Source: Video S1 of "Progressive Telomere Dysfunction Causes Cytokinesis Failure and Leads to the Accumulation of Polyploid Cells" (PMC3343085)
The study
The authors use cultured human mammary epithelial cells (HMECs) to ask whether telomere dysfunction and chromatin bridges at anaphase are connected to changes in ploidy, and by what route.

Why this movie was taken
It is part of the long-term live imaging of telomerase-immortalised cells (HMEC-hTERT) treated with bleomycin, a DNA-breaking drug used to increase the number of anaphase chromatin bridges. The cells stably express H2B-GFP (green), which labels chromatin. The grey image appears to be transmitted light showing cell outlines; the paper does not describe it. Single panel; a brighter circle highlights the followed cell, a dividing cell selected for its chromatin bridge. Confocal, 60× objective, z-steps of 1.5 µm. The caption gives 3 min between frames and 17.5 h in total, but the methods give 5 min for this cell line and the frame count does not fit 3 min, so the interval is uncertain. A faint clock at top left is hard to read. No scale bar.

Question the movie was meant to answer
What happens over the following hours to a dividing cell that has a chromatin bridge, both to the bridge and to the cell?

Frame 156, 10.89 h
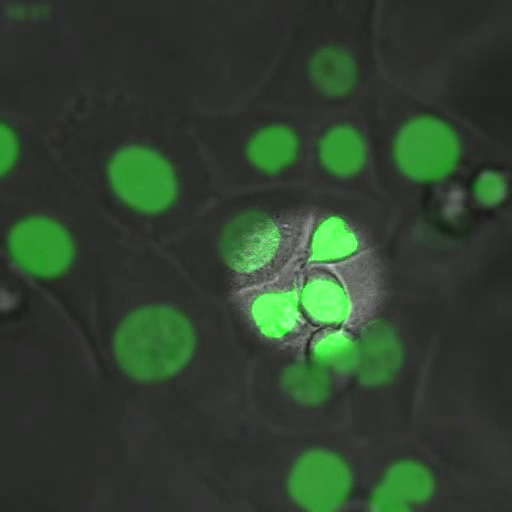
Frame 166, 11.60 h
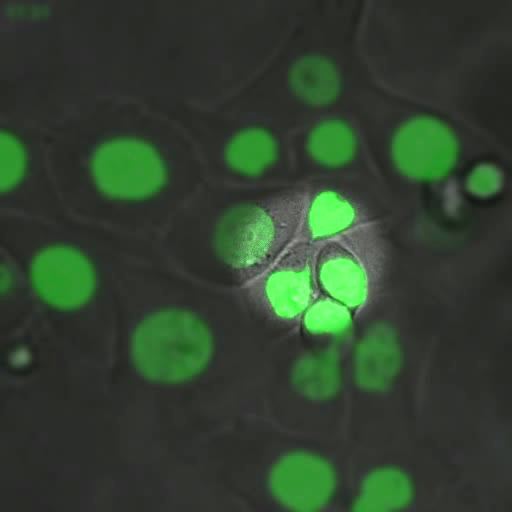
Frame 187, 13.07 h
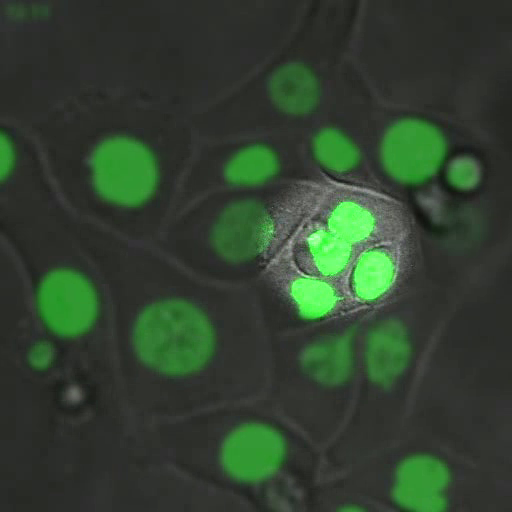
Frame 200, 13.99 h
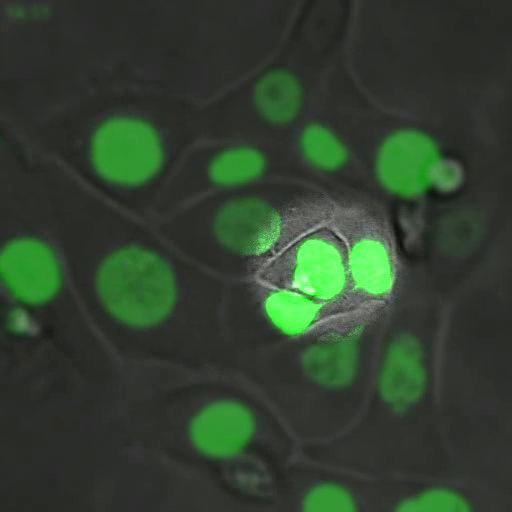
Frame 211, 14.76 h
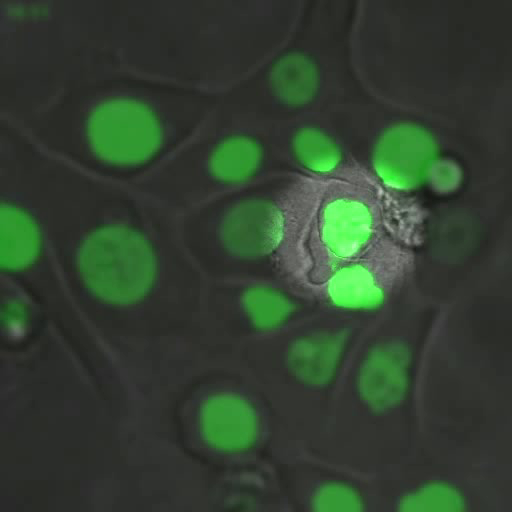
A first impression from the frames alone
Sisters recombine about 11-13 h into interphase, long after a clear partition had formed. Seen: a partition separated the daughters at 2.88 h, and borders still converged on a narrow neck at 8-11.6 h. Between about 11.95 and 13.49 h the nuclei closed up, the neck borders vanished and one rim came to enclose both nuclei. Established: trapped chromatin can delay abscission and lead to furrow regression. Inference: the link may have stayed a stable open canal for most of a G1-length interval and then reopened, so the binucleate state arose late in interphase rather than at mitotic exit. That timing would affect when the ploidy change is scored and what the cell experiences first.

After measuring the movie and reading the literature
Bridged sister cells merge many hours after division
In one filmed pair, two daughter cells joined by a thread of DNA stayed apart for many hours and then ended up as two nuclei inside one cell outline, a late merger that the authors themselves report and for which they show this movie.

What cannot be tested comes first. There is one followed pair, no other movie, and no membrane or midbody marker, so the movie cannot say when the two cytoplasms became one. It can say when the nuclei and visible borders came together.

That part is real. The sisters first lie with a line between them (frames 36-57), then move apart with a chromatin string or tail between the nuclei. Their separation holds at 84-93 px from frame 106 to 166, then falls to 34 px by 192. Over the same stretch the corridor between the flanking borders doubles, from 22-25 px at frames 160-166 to 45 at 174 and 50 at 182. The nuclei touch at 182-184, and from about 190 one rim encloses both until the end. Neighbours keep crisp outlines and there is no splice in the interval. One other pair in the field, also with a chromatin tail early on, was tracked without loss and never closed below 69 px after frame 58. So 1 of 1 followed pair merges and 0 of 1 comparison pair does.

The inference goes further than the pixels. A stable narrow canal that reopens late is the likeliest reading, at about 0.70. Against it, no partition is visible at about frames 86-102, the profile shows no clear pair of borders at 118-148, and the corridor was already about half a nucleus wide before the nuclei closed up. Regression by 5-7 h, with neighbours squeezing an already shared cell, stays at about 0.25. Chromatin as the cause and a G1 state are both untested here. Hours are nominal: the legend and Methods disagree, the clock is illegible, and the frame-to-frame change alters around frames 37-42.

Either way the source paper has it. It asks whether long-lived strings yield binucleated cells 'later on in G1', finds 3 of 14, gives 4.6-12.0 h after anaphase onset, attributes this to furrow regression, cites this video, and contrasts it with early binucleation at about 34 min. Figure 6 shows early fates and still-joined cells, not the merger. Reviews describe the same outcome: abscission delayed for hours, and regression when the canal is not stabilised.

What remains is a description of how the corridor widened in one cell while neighbours pressed on it. That is a detail, not a finding. The observation stands, the interpretation is partly supported, and neither is new.

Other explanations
1. Regression by about 5-7 h, with neighbours later squeezing a cell that was already binucleate. For: no partition at 86-102; corridor of 22-25 px at 110-116 and 160-166; neighbours press in from about 104. Against: two borders pinch between the sisters with a tail pointing in, and a line separated them at 57. Not excluded. Also inside the paper's 4.6-12.0 h range. About 0.25.
2. Abscission completed, then sisters re-fused. For: cannot be excluded without a membrane marker. Against: a chromatin link is visible, so fusion is not needed. About 0.02.
3. One sister slid over the other and a membrane between them is lost in projection. For: overlapping masks and clipped green. Against: one rim for about 55 frames with neighbours' borders still crisp. About 0.03.
4. Mistaken identity or a splice. Against: tracking to frame 192, no jump in 160-195. Below 0.01.

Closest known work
Nearest: PMC3343085 (source, opened): same movie, same claim, same timing. Left over: only the description of how the corridor widened in this one cell.
PMC8699595 (review, passages opened): chromatin bridges delay abscission for several hours; poor checkpoint signalling or canal stabilisation leads to furrow regression and tetraploidy. Same mechanism, general.
PMC12217976 (passages opened): persistent bridges lead to regression and binucleation (citing Steigemann 2009); different trigger and cells.
PMC4910772 (passages opened): long nanotubes in the contractile ring give binucleate cells; an obstacle other than DNA.
PMC12940321 (abstract opening only): actin stabilises chromatin bridges.

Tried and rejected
The border profile along the line between nuclei failed after contact, when no gap remained. Distances after 193 were dropped because the track jumped to a neighbour. The left comparison pair was dropped because its track was lost in 76 frames. The clock could not be read. Clipping hid any lobes or nuclear envelope in the merged mass. An earlier draft called the interpretation fully supported and gave early regression 0.08; the corridor measurement did not justify that.

